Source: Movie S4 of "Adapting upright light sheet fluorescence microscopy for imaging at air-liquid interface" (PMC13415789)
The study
The authors build a device that keeps a pocket of air inside a bath of medium, so that living samples needing an air-liquid interface can be filmed on an upright light sheet microscope. They try it on mouse salivary glands, human epidermal cultures and adult fly brains.

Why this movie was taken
It is a close view of two cells from a larger field in a human epidermal equivalent, made of N/TERT-2G keratinocytes grown on a PTFE Transwell membrane with 5 days of air-liquid interface culture. The culture is imaged from its basal side through the membrane, at 37°C and 5% CO2, with no experimental perturbation described. Grey shows ER-StayGold, a marker of the endoplasmic reticulum; the cells also express a keratin 14 marker, not shown here. Single panel; each frame is a maximum intensity projection of a lattice light sheet volume, deconvolved and displayed with gamma 0.5. Volumes are about 23 s apart; the printed clock runs from 00:00 to 45:17 (min:s). Scale bar 5 µm.

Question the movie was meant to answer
How do the endoplasmic reticulum and the outline of individual keratinocytes behave over time in this culture?

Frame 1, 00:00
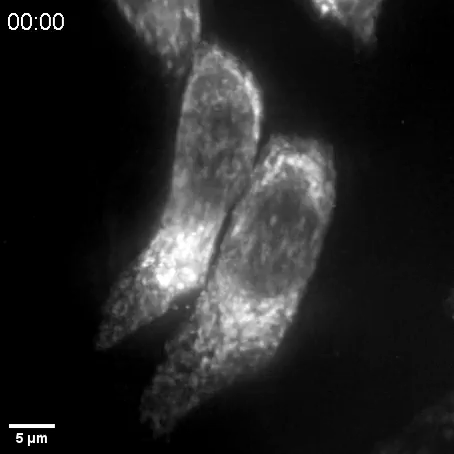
These are two human keratinocytes in a reconstructed epidermis, probably in or near its basal layer since the view comes through the supporting membrane. Basal keratinocytes normally divide, hold on to the substrate and their neighbours, and supply cells that move upward and differentiate, a programme promoted by air exposure. Their endoplasmic reticulum (ER), marked by ER-StayGold, is continuous with the nuclear envelope. It makes membrane and secretory proteins, stores calcium, and is continually remodelled along microtubules and by membrane fusion. With no perturbation applied, the movie asks how this network and the cell outlines behave on their own over 45 minutes.

At the start both cells look to be in interphase: each has a large oval nucleus that excludes the marker, with faint texture over it probably from ER above or below in the projection. Both are elongated and polarized in the same direction, with dense ER at the base of a tapered extension that thins into a looser meshwork; the lower cell also carries a compact ER cap at the opposite end of its nucleus. The extensions are probably thin, possibly protrusive cytoplasm, though direction of movement cannot be judged yet. The cells lie flank to flank, separated by a narrow ER-free line that includes their membranes and cortex. They are not alone: the paper's two-marker movie of the same field shows keratin 14-labelled keratinocytes filling much of the space that is dark here, beside the pair and around its extensions. So expression of the markers is mosaic, and unseen neighbours can push, pull or be crawled over.

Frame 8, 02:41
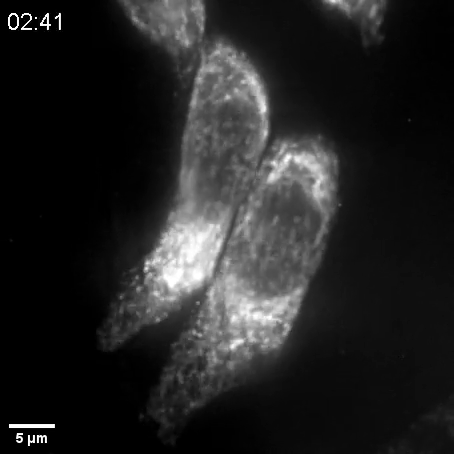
Both keratinocytes keep their polarity and overall shape while the ER inside them is rearranged. In the tapered extensions, open loops give way to a finer, more beaded pattern, and individual bright strands do not persist between frames. Tubules are probably sliding, fusing and growing along microtubules, as in other cultured cells, though 23 s sampling and projection are too coarse to follow single tubules. The dense perinuclear ER stays in place at both ends of the nuclei, so the large-scale arrangement is more stable than the local mesh.

The cells' shared boundary straightens and its ER-free line narrows, especially beside the nuclei. The cortices may be pressing closer together, or ER may be moving nearer the membrane. The neighbour touching the upper cell's end seems to extend faintly labelled cytoplasm along that cell's flank by about 1 µm. Most of the sideways displacement is shared with surrounding specks, so it is not evidence of migration, and direction of movement remains unresolved.

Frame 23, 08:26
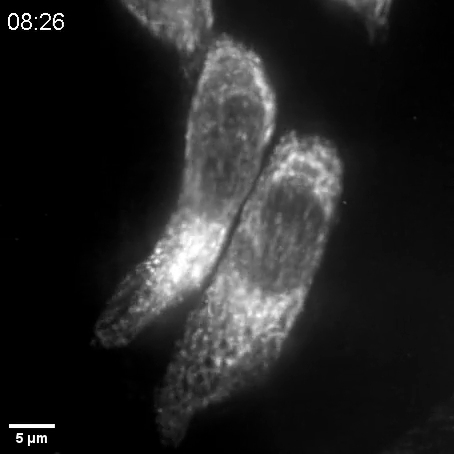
Both keratinocytes remain in interphase, with intact nuclear outlines, while both extensions lengthen. After allowing for the field's shared drift, ER in the upper cell's tapered tip advances by about 1 µm. The lower cell's extension also reaches about 1 µm farther, even as it loses a side corner and narrows toward its point. This probably reflects local actin-driven protrusion, with retraction at the lost corner and ER following, although ER can lag behind the membrane. The lower cell's nucleus meanwhile shifts by about 0.3 µm sideways toward the upper cell, whose own nucleus hardly moves that way; a shift this small is not yet evidence of migration.

Inside the lower cell's extension, the mesh opens around rounded ER-free spaces, possibly occupied by vesicles or mitochondria. Its compact ER cap at the opposite end of the nucleus loosens into strands and loops, so this perinuclear ER is less fixed than I suggested earlier. The densest ER in the upper cell stays put.

The earlier narrowing between the cells has partly reversed, with a clearer ER-free line beside the nuclei. The upper cell's blunt end also tapers away from its neighbour, though whether the membranes separate cannot be seen.

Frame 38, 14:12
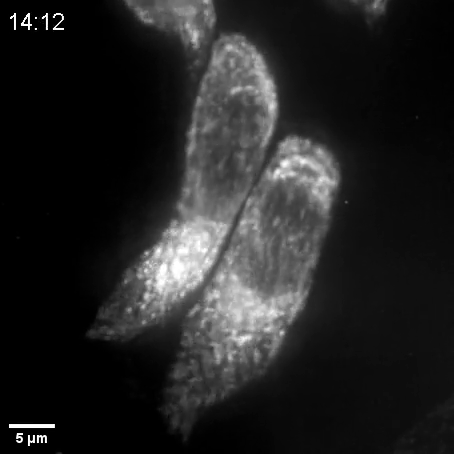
The two keratinocytes remodel differently, still in interphase. The upper cell's tapered extension advances about 1 µm beyond the shared drift, its blunt tip sharpening to a point. Beaded ER fills the formerly sparse outer flank, which bulges outward, while the densest ER stays beside the nucleus. Protrusion probably makes room for ER drawn in along microtubules, although cytoplasm flowing or thickening there could look similar.

The lower cell's extension stops lengthening: its reach hardly changes, but its broad tip frays into a narrow end and its free edge draws in slightly. Its rounded ER-free spaces give way to finer grains and short lengthwise strands, so whatever occupied them was mobile or displaced. At the opposite end, the outline draws in by about 0.5 µm and the loosened ER cap gathers into arcs following the nuclear edge, showing that the loosening was reversible.

The lower cell's nucleus keeps shifting sideways toward the upper cell, by another 0.4–0.5 µm, and its outer edge follows, while the upper nucleus stays in place. So this cell is being displaced as well as contracting slightly; it may be crawling sideways, or unlabelled neighbours may be pushing it. The ER-free line moves with it and stays narrow and continuous, so the flank contact is probably stable.

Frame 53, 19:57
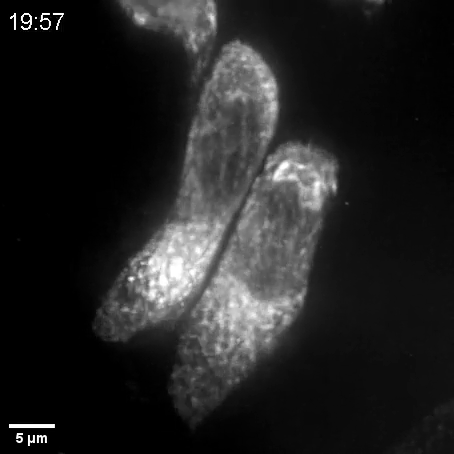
Both keratinocytes now draw in at both ends, so the upper cell's protrusion was temporary at least at its tip. After allowing for drift, the lower cell's extension withdraws steadily by about 1.5 µm. The upper cell's pointed tip holds until after 18:02, then pulls back by nearly 1 µm and rounds. Their opposite ends shorten by about 0.5 µm. Actomyosin contraction with weakened adhesion at the tips is a likely cause, although ER withdrawal or tilting of the cells could also shorten these outlines. The lower cell's nucleus and outer edge also keep moving sideways toward the upper cell, the nucleus by another 0.5 µm, so contraction of the tips is not the whole story. The persistent ER-free line argues against detachment from each other.

The lower cell's ER cap condenses into a bright hooked band beside the nucleus, possibly stacked sheets or bundled tubules. Its outer flank draws in beside it, leaving a shoulder with fine strands that could be retraction fibres. In the upper cell, ER opens around rounded spaces near the tip, as the lower cell's did earlier. Both nuclei remain outlined, so this is not evidence of mitotic rounding. Meanwhile, the neighbour's thin process extends about 1 µm along the upper cell's flank.

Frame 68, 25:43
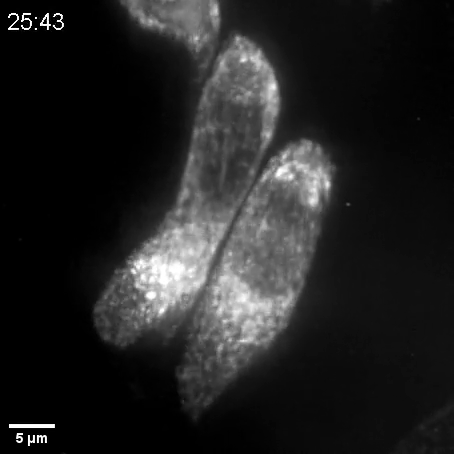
The two keratinocytes stop drawing in at both ends together. Beyond the shared drift, the upper cell's nuclear end first pulls in a little more, to about 21:29, then springs back by about 1 µm, most of it by 23:01. Its tip rounds out and advances slightly while faint ER-labelled cytoplasm fills the notch beside the lower cell. The lower cell's extension withdraws by a further 0.8 µm or so until about 22:38, then holds its reach and narrows; its opposite end advances by at most about 0.5 µm. Continued actomyosin contraction could produce both, but local protrusion at the nuclear end would look similar.

The lower cell's nucleus shifts sideways by another 0.4 µm. Altogether it has moved about 1.8 µm toward the upper cell since the start, steadily, at roughly 0.07 µm per minute, carrying its outer edge and much of the shared boundary along while the upper nucleus moved less than 0.5 µm. This is real displacement as well as shape change, too slow and short to separate crawling from pushing by unlabelled neighbours or rolling about the cell's long axis.

The lower cell's hooked ER band breaks into grains and its shoulder smooths, so both were temporary. In the upper cell, dense ER becomes beaded and a compact body about 1 µm wide stands out, possibly a sheet cluster or whorl. The ER-free line narrows but remains continuous, supporting persistent flank contact. The neighbour's process largely keeps its new reach.

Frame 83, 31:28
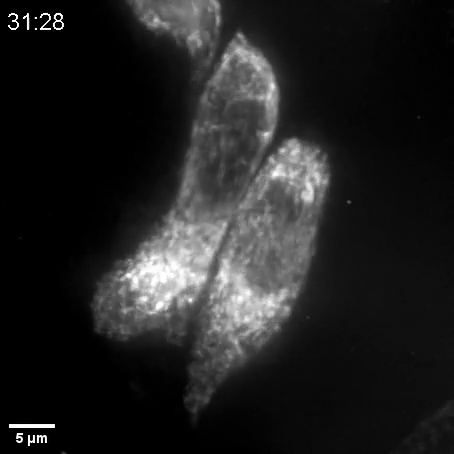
The two keratinocytes keep the same front-to-back axis, and the lower cell's extension now thins without shortening. After drift, its width falls by roughly 1.5–2 µm, drawn in from both sides, while its point holds as a faint tail. An adhesion anchoring the tip as the cortex contracts would explain this, but thinning cytoplasm or ER withdrawal would look similar. Short ER strands line up along the extension late in the interval, probably along microtubules.

The upper cell's extension broadens as ER fills the notch; its outer edge creeps outward by about 0.3 µm while its lower margin draws up by a similar amount. Its opposite end sharpens to a point after 28:24, and ER there opens into strands around a clearer nuclear edge. Its compact ER body disperses, making a stable whorl unlikely.

The lower cell's ER cap spreads and partly re-forms a hook. The sideways shift of its nucleus has stopped. Between the extensions the gap widens, but beside the nuclei the ER-free line is lost over a short stretch, probably because the cell edges press together or overlap in projection, as might follow from the lower cell's earlier approach; this is not evidence of fusion.

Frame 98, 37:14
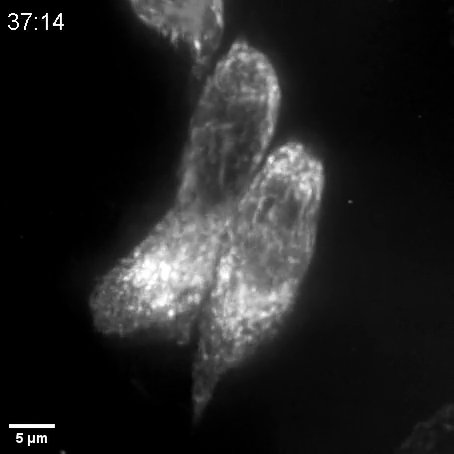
Both keratinocytes draw in at their nuclear ends, while the lower cell's extension remains drawn out. Beyond the small shared drift, the upper cell's pointed end retreats by nearly 1 µm and rounds, undoing its earlier sharpening. The lower cell's opposite end shortens by about 0.5 µm and its shoulder narrows. Its extension loses another 1 µm or so of width, yet the tip does not retreat and becomes a fine spike. This favours a tip held by adhesion while the cortex contracts, though adhesions are not labelled.

ER also closes over the upper cell's formerly clear nuclear edge. Lengthwise and crosswise lines over that nucleus persist while nearby ER changes, so they may be nuclear envelope folds. After about 34:32, a slot bordered by strands opens over the lower nucleus, either another fold or a gap in overlying ER.

Between the cells, the ER-free line becomes indistinct at mid-flank but stays clear on either side, consistent with overlapping edges rather than fusion.

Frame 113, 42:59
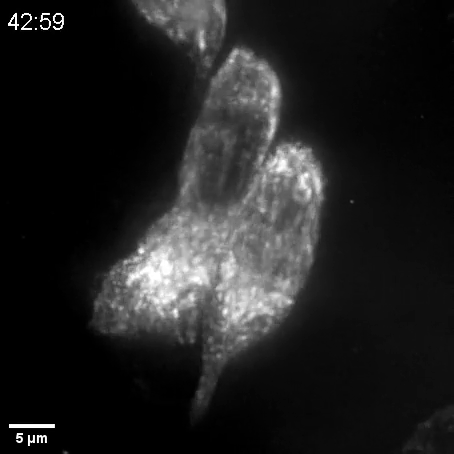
The two keratinocytes' outlines keep remodelling while their shared axis holds. After drift, the upper cell's nuclear end draws in by almost another 1 µm. The lower cell's extension thins into a stalk, most of all near its base, where the width falls by more than 2 µm: the outer edge withdraws by up to about 2 µm and the inner edge by less than 1 µm. Its tip shortens by at most about 0.5 µm. This continues to fit cortical contraction against an anchored tip, though ER withdrawal would look similar. The upper cell's extension tip gains about 0.3 µm.

In the lower cell's cap, ER curls into a loop about 2 µm across, discernible from around 39:09 and still there at the end. It may be a curved sheet seen edge-on, or ER wrapped around an unlabelled organelle. The slot over that nucleus largely closes, so it was probably a gap in overlying ER or a shallow, reversible fold. Over the upper nucleus, the lengthwise lines persist but the crosswise ones fade, weakening the fold interpretation for the latter.

The ER-free line is lost along more of the mid-flank but remains between the extensions, so overlapping edges are still likelier than fusion.

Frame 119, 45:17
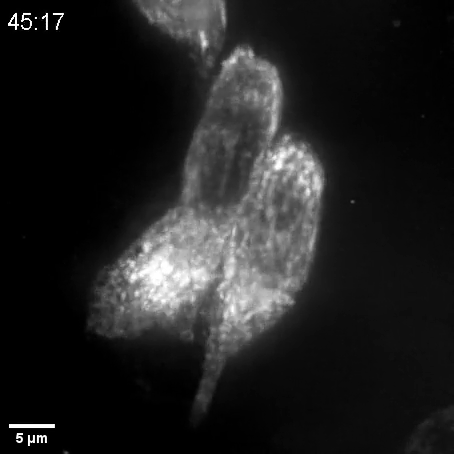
Both keratinocytes push their nuclear ends outward again as the movie closes, so their recent shortening was reversible. Beyond negligible drift, the lower cell's end advances by nearly 1 µm at the corner beside the upper cell, while the upper cell's raises a small bump of about 0.3 µm and its extension tip gains roughly 0.5 µm. The lower cell's stalk keeps its length, still consistent with an anchored tip.

The lower cell's ER loop breaks into grains by about 44:08, making a lasting ER wrapping around an organelle less likely. Lengthwise strands become clearer over its nucleus, probably ER aligned along microtubules or shallow envelope folds.

At mid-flank, a thin ER strand about 3 µm long sharpens along the lower cell's edge, and part of the ER-free line reappears beside it. That further supports overlapping edges rather than fusion. Over 45 minutes, both cells stayed in interphase and kept their axis and contact while ER and edges remodelled. The lower cell's nucleus ended almost 2 µm closer to the upper cell, a shift made in the first 25 minutes or so, and the upper cell's extension ended about 3 µm farther out to that same side; neither cell travelled along its own axis by a comparable amount.

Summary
These human keratinocytes hold a stable overall polarity while the ER and cell edges turn over continually. The ER surrounds the nucleus and spreads into the cytoplasm, probably guided by microtubules, while actomyosin and adhesion probably shape the edges. Keratin 14-labelled neighbours, seen in the paper's two-marker movie of this field, fill much of the dark space around them.

At 00:00 both cells have oval interphase nuclei, similarly directed tapered extensions and a narrow ER-free line between them. Both tips advance by about 1 µm by 08:26; the upper one continues to 14:12 while the lower one stalls, and by 19:57 both cells draw in at both ends. Through the first 25 minutes or so the lower cell's nucleus shifts steadily sideways, about 1.8 µm toward the upper cell, whose nucleus barely moves; then it stops. The upper cell's extension rounds by 25:43 and ends broad and blunt, about 3 µm farther out than it began. The lower cell's extension stops withdrawing by about 22:38, then thins from roughly 7–8 µm to a stalk of about 2 µm by 45:17; its tip ends about 1 µm short of its starting position and about 2 µm short of its farthest reach.

Meanwhile ER hooks, loops and compact bodies form and disperse within minutes, and the line between the cells is lost beside the nuclei by 31:28 and along more of the mid-flank later. Neither cell divides or visibly separates.

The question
The movie answers this partly. The ER keeps a stable large-scale layout, dense beside the nucleus and looser in the extensions, while its local mesh rearranges, as 00:00, 08:26 and 25:43 show. Outlines protrude and retract by about 1 µm over minutes, often reversibly. Slower changes last: across 25:43, 37:14 and 45:17, one extension thins persistently while the other broadens, and the lower nucleus keeps its sideways shift.

The outline is inferred from ER, so membrane edges free of ER are missed. Projection hides depth and overlap, and 23 s sampling cannot follow single tubules. Two cells without perturbation cannot establish mechanism or what is typical of the culture.

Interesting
1. The lower cell's extension becomes a stalk with little tip retreat as the upper cell's broadens toward the gap. This could mean cortical contraction against an anchored tip, perhaps coupled between neighbours. The shape change is clear; anchoring is moderately likely, and coupling is a guess. Label membrane, paxillin and myosin, inhibit ROCK, and compare many pairs.

2. The lower cell approaches the upper one sideways until about 25:43, and only then does the ER-free line disappear along much of the mid-flank. One cell may be sliding over the other, possibly as an early step toward leaving the basal layer; delamination is a known route of keratinocyte exit in organotypic cultures (PMC5849617). The order of events is clear and overlap fairly likely; delamination is speculative, and unlabelled neighbours may simply push. Inspect the original volumes in cross-section, with membrane, E-cadherin and keratin 14 labels, and follow the cells for hours.

3. Lengthwise ER lines over the upper nucleus remain visible from 25:43 to 45:17 while nearby ER changes, and one can be followed from about 17 minutes. They may be nuclear envelope folds or ER on stable microtubules. Their persistence is fairly certain, their identity is not. Label lamin and microtubules, then depolymerize microtubules.

